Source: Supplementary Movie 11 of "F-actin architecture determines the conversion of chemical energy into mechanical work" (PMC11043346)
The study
The authors enclose purified actin, with or without skeletal muscle myosin II and other actin-binding proteins, in lipid-covered water-in-oil droplets. They image the actin network while measuring ATP use with an NADH-coupled assay, to ask how network architecture relates to energy use. There are no cells.

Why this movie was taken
It is a myosin-free test of actin with different nucleators. Four columns, labelled in the frames: Control (elsewhere in the paper, NADH without proteins; its exact content is not restated for this movie), w/o nucleator, Arp2/3 (300 nM, nucleates branched filaments) and mDia1 (300 nM, a formin, nucleates linear filaments). Actin is 6 µM, profilin 3 µM. Top row: actin (rhodamine-actin, red); the Control top panel is displayed yellow-green. Bottom row: NADH fluorescence (white); one NADH is oxidised for each ADP converted back to ATP, so its loss reports ATP consumed, apart from photobleaching. Confocal for actin; printed clock 0 to 20 min, 21 frames, about 1 min apart. Scale bars 10 µm.

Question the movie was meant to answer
Without myosin, what do the actin and the NADH signal do over time in each condition, and do the conditions differ?

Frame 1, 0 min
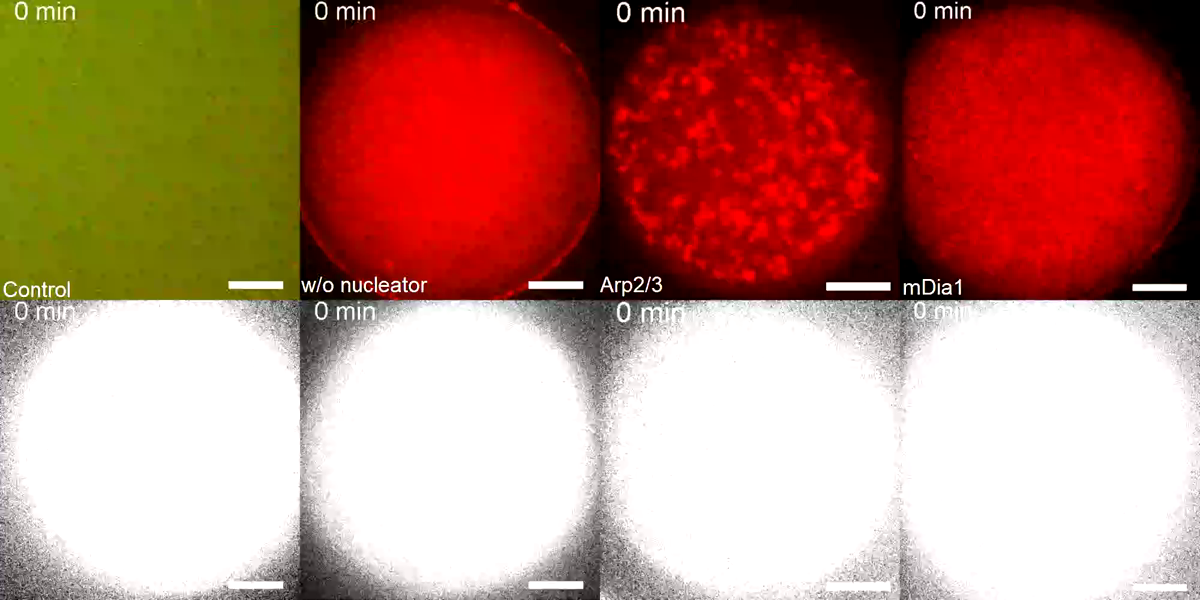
Each droplet is a cell-sized, lipid-bounded reaction chamber in which purified actin can assemble without myosin. Actin monomers carry ATP, hydrolyse it after joining a filament, and later release phosphate, with a half-time near 100 s inside filaments [PMC3181223]. ATP is spent continuously only if filaments also lose ADP-actin that reloads with ATP, so assembly alone should cost roughly one ATP per subunit. Profilin suppresses spontaneous nucleation, leaving the nucleator to set the architecture: Arp2/3 builds branches off existing filaments, whereas mDia1 starts linear filaments and stays on their growing barbed ends, feeding them profilin-actin [PMC5969902]. The coupled assay oxidises one NADH for each ADP recycled, so the experiment asks whether architecture alone changes ATP use.

At clock zero the networks already differ. With Arp2/3, actin is gathered into many foci, each about 1.5 µm wide, throughout the droplet, probably dense branched patches that formed before imaging began. Without nucleator, actin is nearly uniform, with a thin, patchy enrichment at the lipid boundary; with mDia1 it is finely grained but lacks foci. Single filaments are unresolved, so uniform signal could be monomer or a fine mesh. The control matches the Movie 1 droplet described as lacking actin and myosin, and shows no actin structure. NADH is abundant in all four droplets, but the interiors are saturated, so starting levels cannot be compared and only the dimmer margins can report early loss.

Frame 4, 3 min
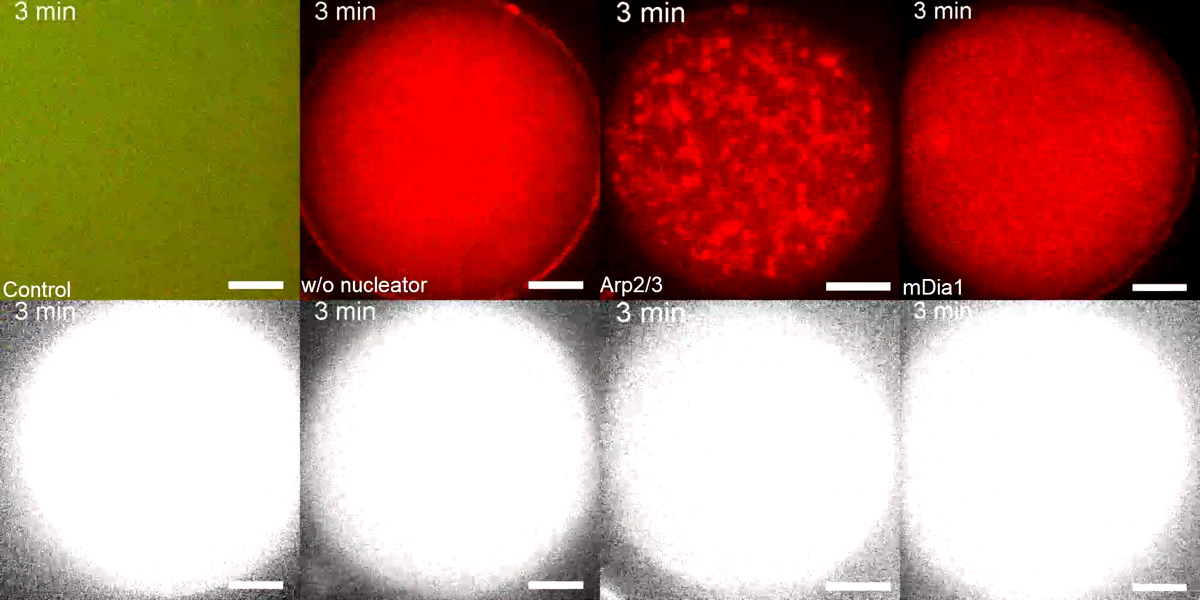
Without myosin, none of the actin networks contracts or gathers toward a centre. The Arp2/3 patches are restless: they stay numerous and spread through the droplet, but their arrangement changes so much each minute that few can be followed, and between 2 and 3 min it is replaced almost completely. The patches are therefore probably not locked into one stiff, droplet-spanning gel. Thermal drift alone could carry free, micron-sized clusters several microns in a minute; patch assembly and disassembly, droplet flow or a focal shift could also reshuffle them. Only turnover would require ATP. They look slightly less distinct by 3 min, too small a change to call disassembly.

Without nucleator, actin sharpens its enrichment at the lipid boundary within the first minute or two while its interior stays nearly uniform. With mDia1 it remains fine-textured, as expected if linear filaments form an unresolved mesh, but by 3 min one faint, diffuse focus, about 6 µm across, stands out near one side. NADH is already falling at the unsaturated margins of all four droplets, by roughly 10% and only slightly less in the actin-free control, so early loss is mostly not distinguishable from bleaching.

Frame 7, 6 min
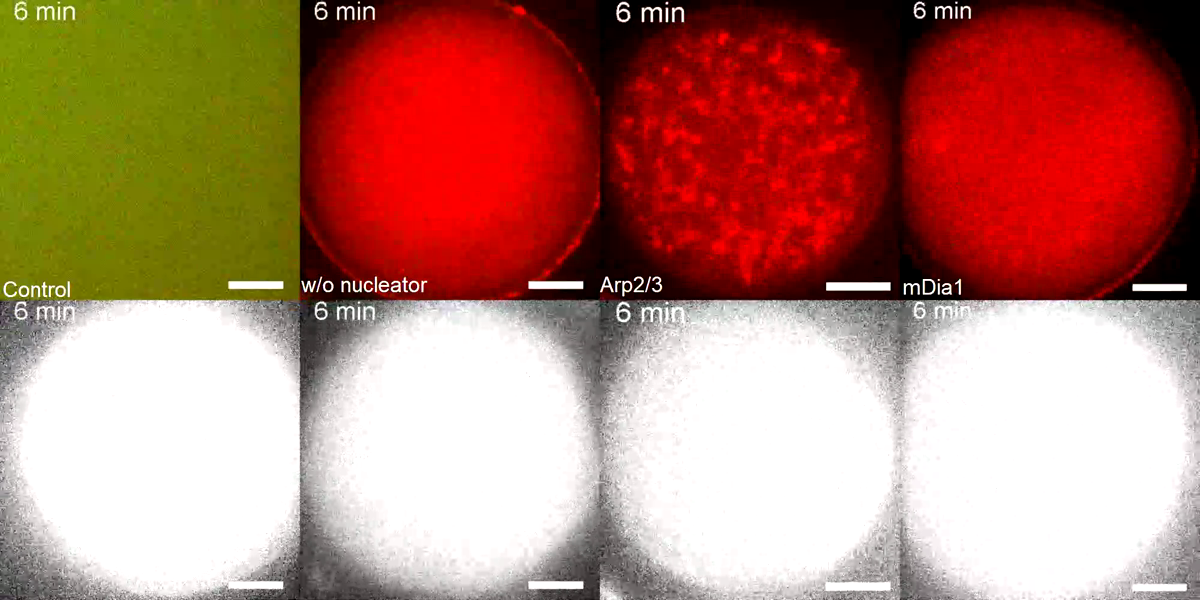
With Arp2/3, the branched patches begin to settle into place. Their arrangement still shifts early in the interval, but from 5 to 6 min about half of the droplet can be matched from one frame to the next, including a wedge reaching toward the droplet boundary and an elongated patch near one side. Whole patches are therefore not all dissolving and reforming every minute, though subunits could still exchange within them. Slower rearrangement would fit growing filaments entangling neighbouring patches, or droplet flow dying down. The balance of actin between centre and periphery hardly changes, so without myosin there is still no inward gathering.

Actin without nucleator keeps its distribution and its boundary enrichment. With mDia1, actin now accumulates along part of the lipid boundary as a thin rim that was barely visible at 3 min, and the diffuse focus near one side persists; formin-grown filaments may be adsorbing or being pressed there. NADH keeps falling at the droplet margins, to roughly 82-84% of the starting signal in the actin droplets and just under 90% in the control. Most of that loss is therefore shared with a droplet that has no actin, and the nucleators cannot be ranked.

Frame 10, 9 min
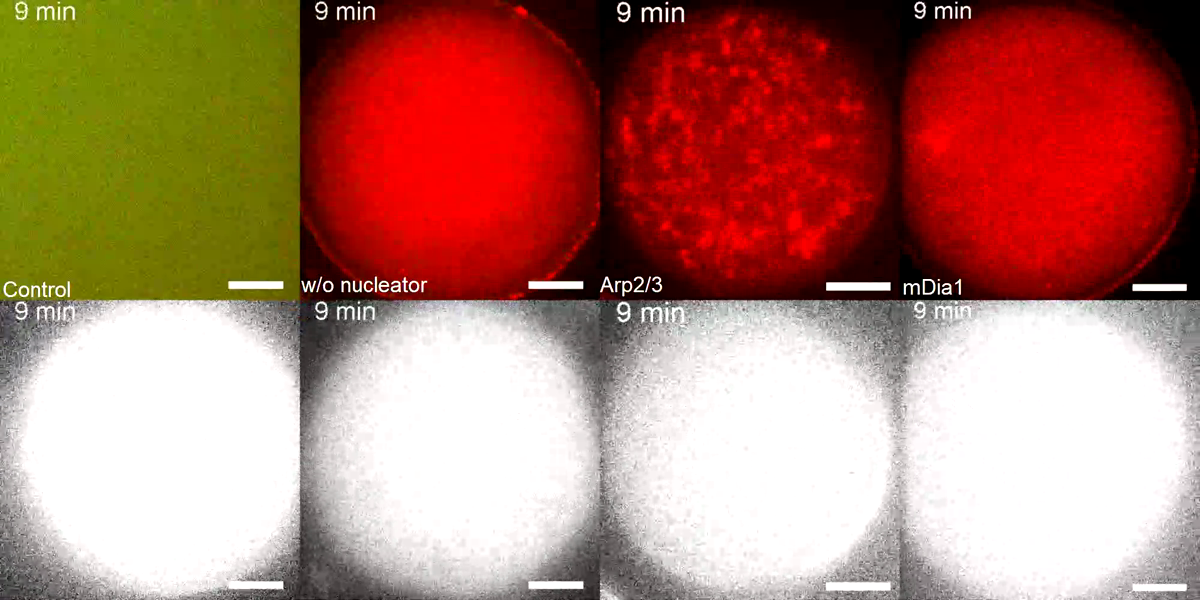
NADH is now falling visibly in the actin droplets, and the coupled assay registers this loss without any myosin. The signal becomes grainy, just below saturation, across much of the droplets without nucleator and with Arp2/3, while with mDia1 and in the control the interiors stay saturated. That difference mainly shows which interiors began less bright: at the unsaturated margins mDia1 has lost about as much as the others, roughly a quarter, and the control about a sixth. A modest excess over the control would fit ATP use by actin assembly or turnover, but its size is uncertain and the order of leaving saturation is not a ranking of rates.

With Arp2/3, an elongated patch near one side persists throughout, while the wedge at the boundary is gone by 7 min and many neighbours rearrange. Settling resumes after that upset, with more than half of the droplet matching between frames by 8-9 min. Some patches are held or slow, while others still move, remodel or leave the focal plane. A coarser clump near the boundary at 9 min may be patches meeting.

With mDia1, the boundary rim and the diffuse focus both strengthen. Without nucleator, the boundary enrichment instead begins to weaken on one side from 8 min.

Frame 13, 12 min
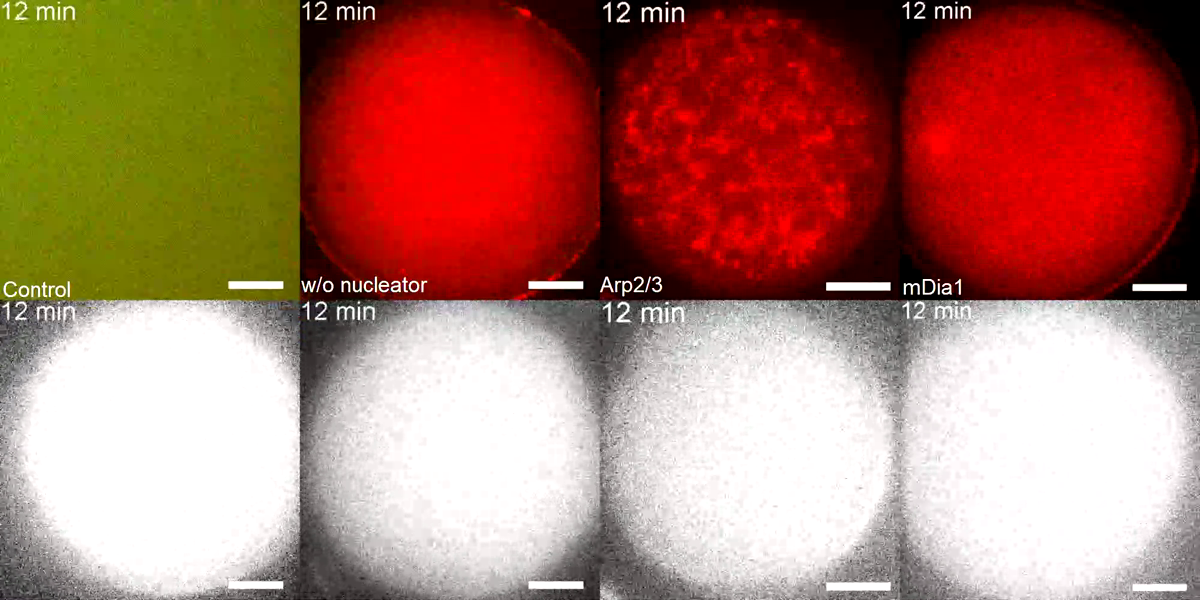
The coupled assay keeps registering NADH loss in all three actin droplets, and mDia1 has now joined the others in turning grainy, just below saturation. The control is still saturated across most of its interior, but its unsaturated margin has lost about a quarter of its signal, against 28-34% in the actin droplets. The excess that could be ATP use by actin, from assembly plus some subunit turnover, is therefore smaller than the saturated interiors suggest. mDia1's later exit from saturation probably reflects a brighter start, not slower ATP use.

With Arp2/3, the boundary clump seen at 9 min loosens and spreads along that side rather than compacting, while the elongated patch opposite persists to 11 min and is less distinct by 12. Neighbouring patches look locally chained, but their number and the gaps between them have changed little since 6-9 min. What has changed is their mobility: much of the arrangement now carries over from minute to minute. Branched filaments may be entangling neighbouring patches, though flow dying down would look similar.

With mDia1, the diffuse focus is brighter and holds its place, so a bundle or aggregate is more likely than a passing object. Without nucleator, the boundary enrichment has weakened further as that edge blurs.

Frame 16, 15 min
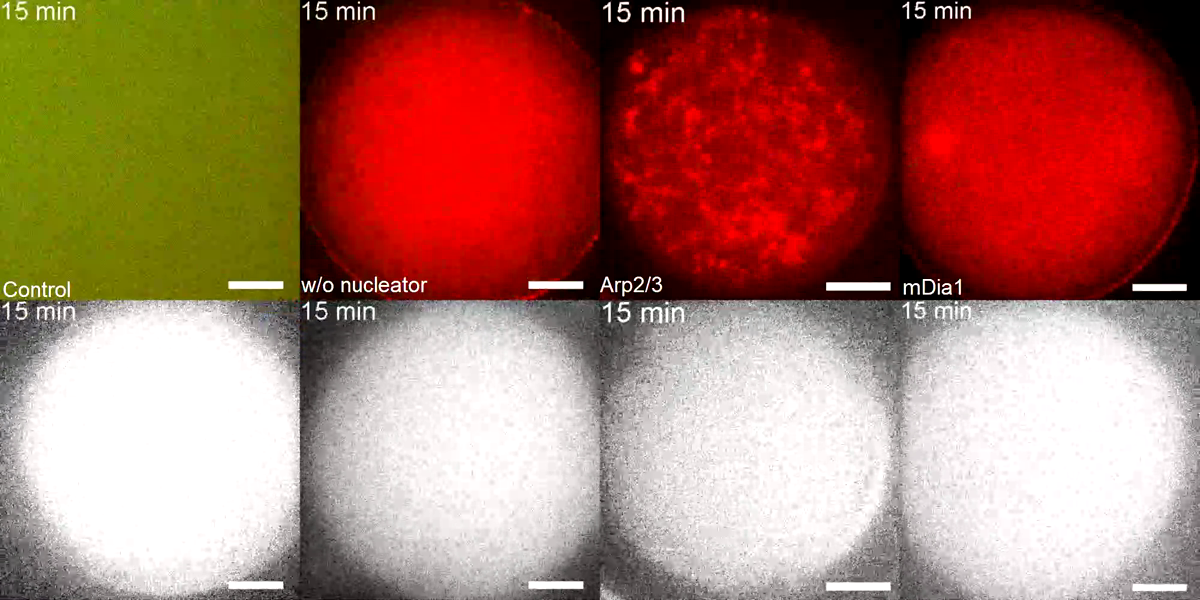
The assay keeps losing NADH in all three actin droplets. Without nucleator and with Arp2/3, most of the interior has now dropped below saturation to a grainy grey-white; mDia1's interior looks brighter, but its unsaturated margin has fallen as far as that of the droplet without nucleator. The control's interior is still saturated, yet its margin has lost about a third, so a large part of the decline does not need actin. The comparable dimming without nucleator suggests that dense branched patches are not needed for the loss. Filaments too fine to resolve could be spending ATP there, probably from spontaneous nucleation. Bleaching and unequal starting levels still prevent a ranking of rates.

With Arp2/3, the branched patches gather into a coarse clump near the boundary, densest at 14 min and already looser at 15. A compact focus on the opposite side, present by 13 min, persists. Patches thus seem to meet and partly separate, as weakly entangled clusters would, though focal drift could contribute. Without myosin, nothing visible pulls them into one mass.

Without nucleator, the boundary enrichment is now nearly lost on one side, where the edge also blurs and shifts outward, so a shift of the droplet or focal plane is the simplest reading. With mDia1, the rim and the diffuse focus persist.

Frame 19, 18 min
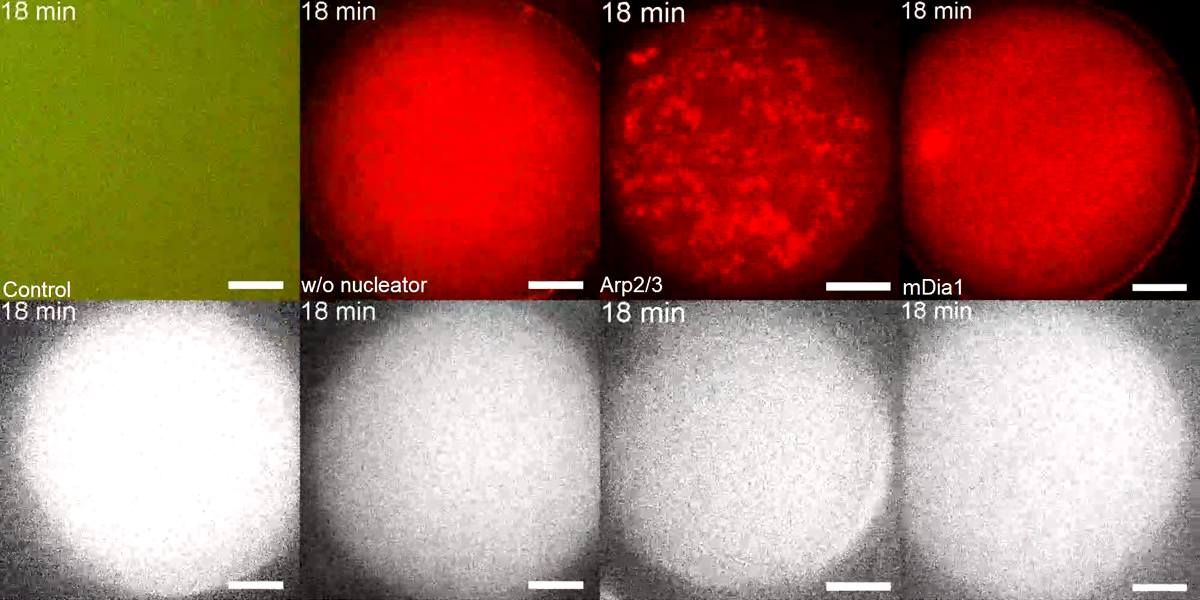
The coupled assay keeps losing NADH at 15-18 min in all three actin droplets. mDia1 now dims to a grainy off-white across its interior, though less than the droplets without nucleator and with Arp2/3; the control still holds a saturated interior, while its margin keeps falling. One round of assembly could spend at most about 6 µM ATP, so any loss beyond that and beyond the control's would need subunit turnover. Without the NADH concentration, and with bleaching uncorrected, this remains a guess.

With Arp2/3, the branched patches become somewhat coarser: the largest dim gaps are about 15% wider than in the first minutes, and neighbouring patches join into larger clusters, while single patches keep their width. The compact focus becomes elongated, while the boundary clump, dense again at 16 min, spreads into a looser band. About three quarters of the droplet matches from 17 to 18 min, so entanglement may be slowing the patches, without any inward contraction.

With mDia1, the single diffuse actin focus becomes abruptly brighter at 16 min and then stays so, about 6 µm across. The suddenness suggests a small focal change on top of any real growth of a filament bundle or aggregate. Without nucleator, the boundary enrichment is lost on the side that has blurred.

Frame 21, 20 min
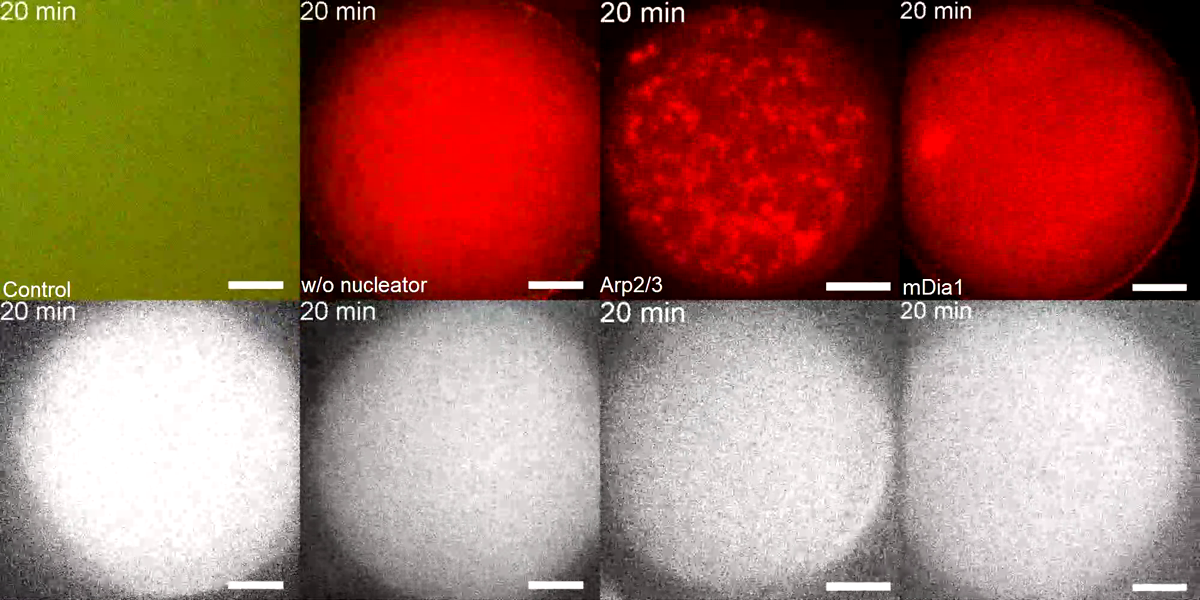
The coupled assay is still losing NADH in every actin droplet at the end of the movie. mDia1 now has a grainy grey-white interior, closer to the droplets without nucleator and with Arp2/3. The control only begins to show grain inside, but at its unsaturated margin it has lost roughly 30-40% of its signal, against 40-50% in the actin droplets. The control matches a droplet described elsewhere in the paper's movies as lacking actin and myosin, so its loss is bleaching or oxidation that does not need actin, and much of the decline in the other droplets is probably the same. The modest excess fits ATP use by actin without myosin, but saturation and unknown starting levels leave the nucleators unranked.

With Arp2/3, the compact focus and the clump near the opposite boundary persist through 20 min, and most patches between them now keep their places from minute to minute while changing more gradually. That suggests slowing by local entanglement, without global contraction: actin stays as evenly shared between centre and periphery as before. The mDia1 focus holds its place, which favours a bundle or aggregate, and its boundary rim remains. Actin without nucleator stays nearly uniform inside: nucleators clearly change architecture, but not visibly ATP use to match.

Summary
Each droplet is a closed chamber in which actin can assemble without myosin. Its subunits hydrolyse ATP after joining filaments, and the assay oxidises one NADH per ADP recycled. Architecture differs from 0 min: Arp2/3 actin forms many foci about 1.5 µm wide, probably branched patches, whereas actin without nucleator or with mDia1 is nearly uniform or finely textured. In the first 3 min the patches reshuffle almost completely each minute. They then slow: about half the droplet matches between frames by 6 min, and most of it by 18-20 min. Coarsening is mild and late, with the largest gaps about 15% wider and some larger clusters from about 15 min. No network collapses inward, which fits the absence of a motor. mDia1 actin gains one diffuse focus by 3 min and a boundary rim from about 5 min. NADH falls from the first minutes at the margins of all four droplets, control included. Interiors leave saturation without nucleator and with Arp2/3 (9-15 min), then with mDia1; the control's barely does by 20 min. The excess loss over the control probably reflects assembly and subunit turnover.

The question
The movie answers partly. Actin clearly differs between conditions: Arp2/3 makes patches that slow down, and the other two networks stay broadly uniform inside, apart from the mDia1 focus and boundary enrichments. NADH falls in all three actin droplets, and the saturated interiors make the control look almost unchanged. Where the signal is unsaturated, however, the control loses roughly 30-40% by 20 min and the actin droplets 40-50%, so the part attributable to actin is modest. mDia1's apparent lag mostly reflects a brighter start. In the paper's myosin movies, droplets with 25-50 nM myosin lose nearly all NADH signal in the same time, so any ATP use by actin alone is small beside the motor's. Rates cannot be ranked, because interiors are saturated, starting levels are unknown, the margin includes out-of-focus light, and only one droplet per condition is shown. The control and no-nucleator recordings match the control and "actin only" droplets of Movie 1: the control therefore lacks actin and myosin, and whether the no-nucleator droplet held profilin is uncertain.

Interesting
1. Arp2/3 patches progressively lose mobility without myosin or any added crosslinker named for this movie (0-3 versus 18-20 min). Branched clusters may entangle as filaments grow, or flow inside the droplet may die down. I am confident of the slowing, less so of the mild coarsening, and not of the cause. Tracer beads would separate flow from gelation; photobleaching single patches, or stabilising filaments with phalloidin after they form, would test turnover.

2. The mDia1 droplet holds one diffuse actin focus, about 6 µm across, absent at 0 min, visible by 3 min and brighter through 10 min, with a sudden step at 16 min. It could be a bundle or aggregate growing in place, with a focal change adding the step. I am confident it persists, but not of its identity. Z-stacks, labelled mDia1 and replicate droplets would help.

3. Boundary actin changes in opposite directions. Without nucleator, the rim sharpens by 1-2 min, weakens on one side from 8 min and is lost there by about 16 min; with mDia1, a rim appears from about 5 min, strengthens to 9-10 min and remains. Formin-grown filaments may accumulate at the lipid. The loss without nucleator is less secure, because that edge blurs and shifts outward by a few microns, as a moving droplet or focal plane would produce. Z-stacks, a lipid marker and boundary photobleaching would test this.

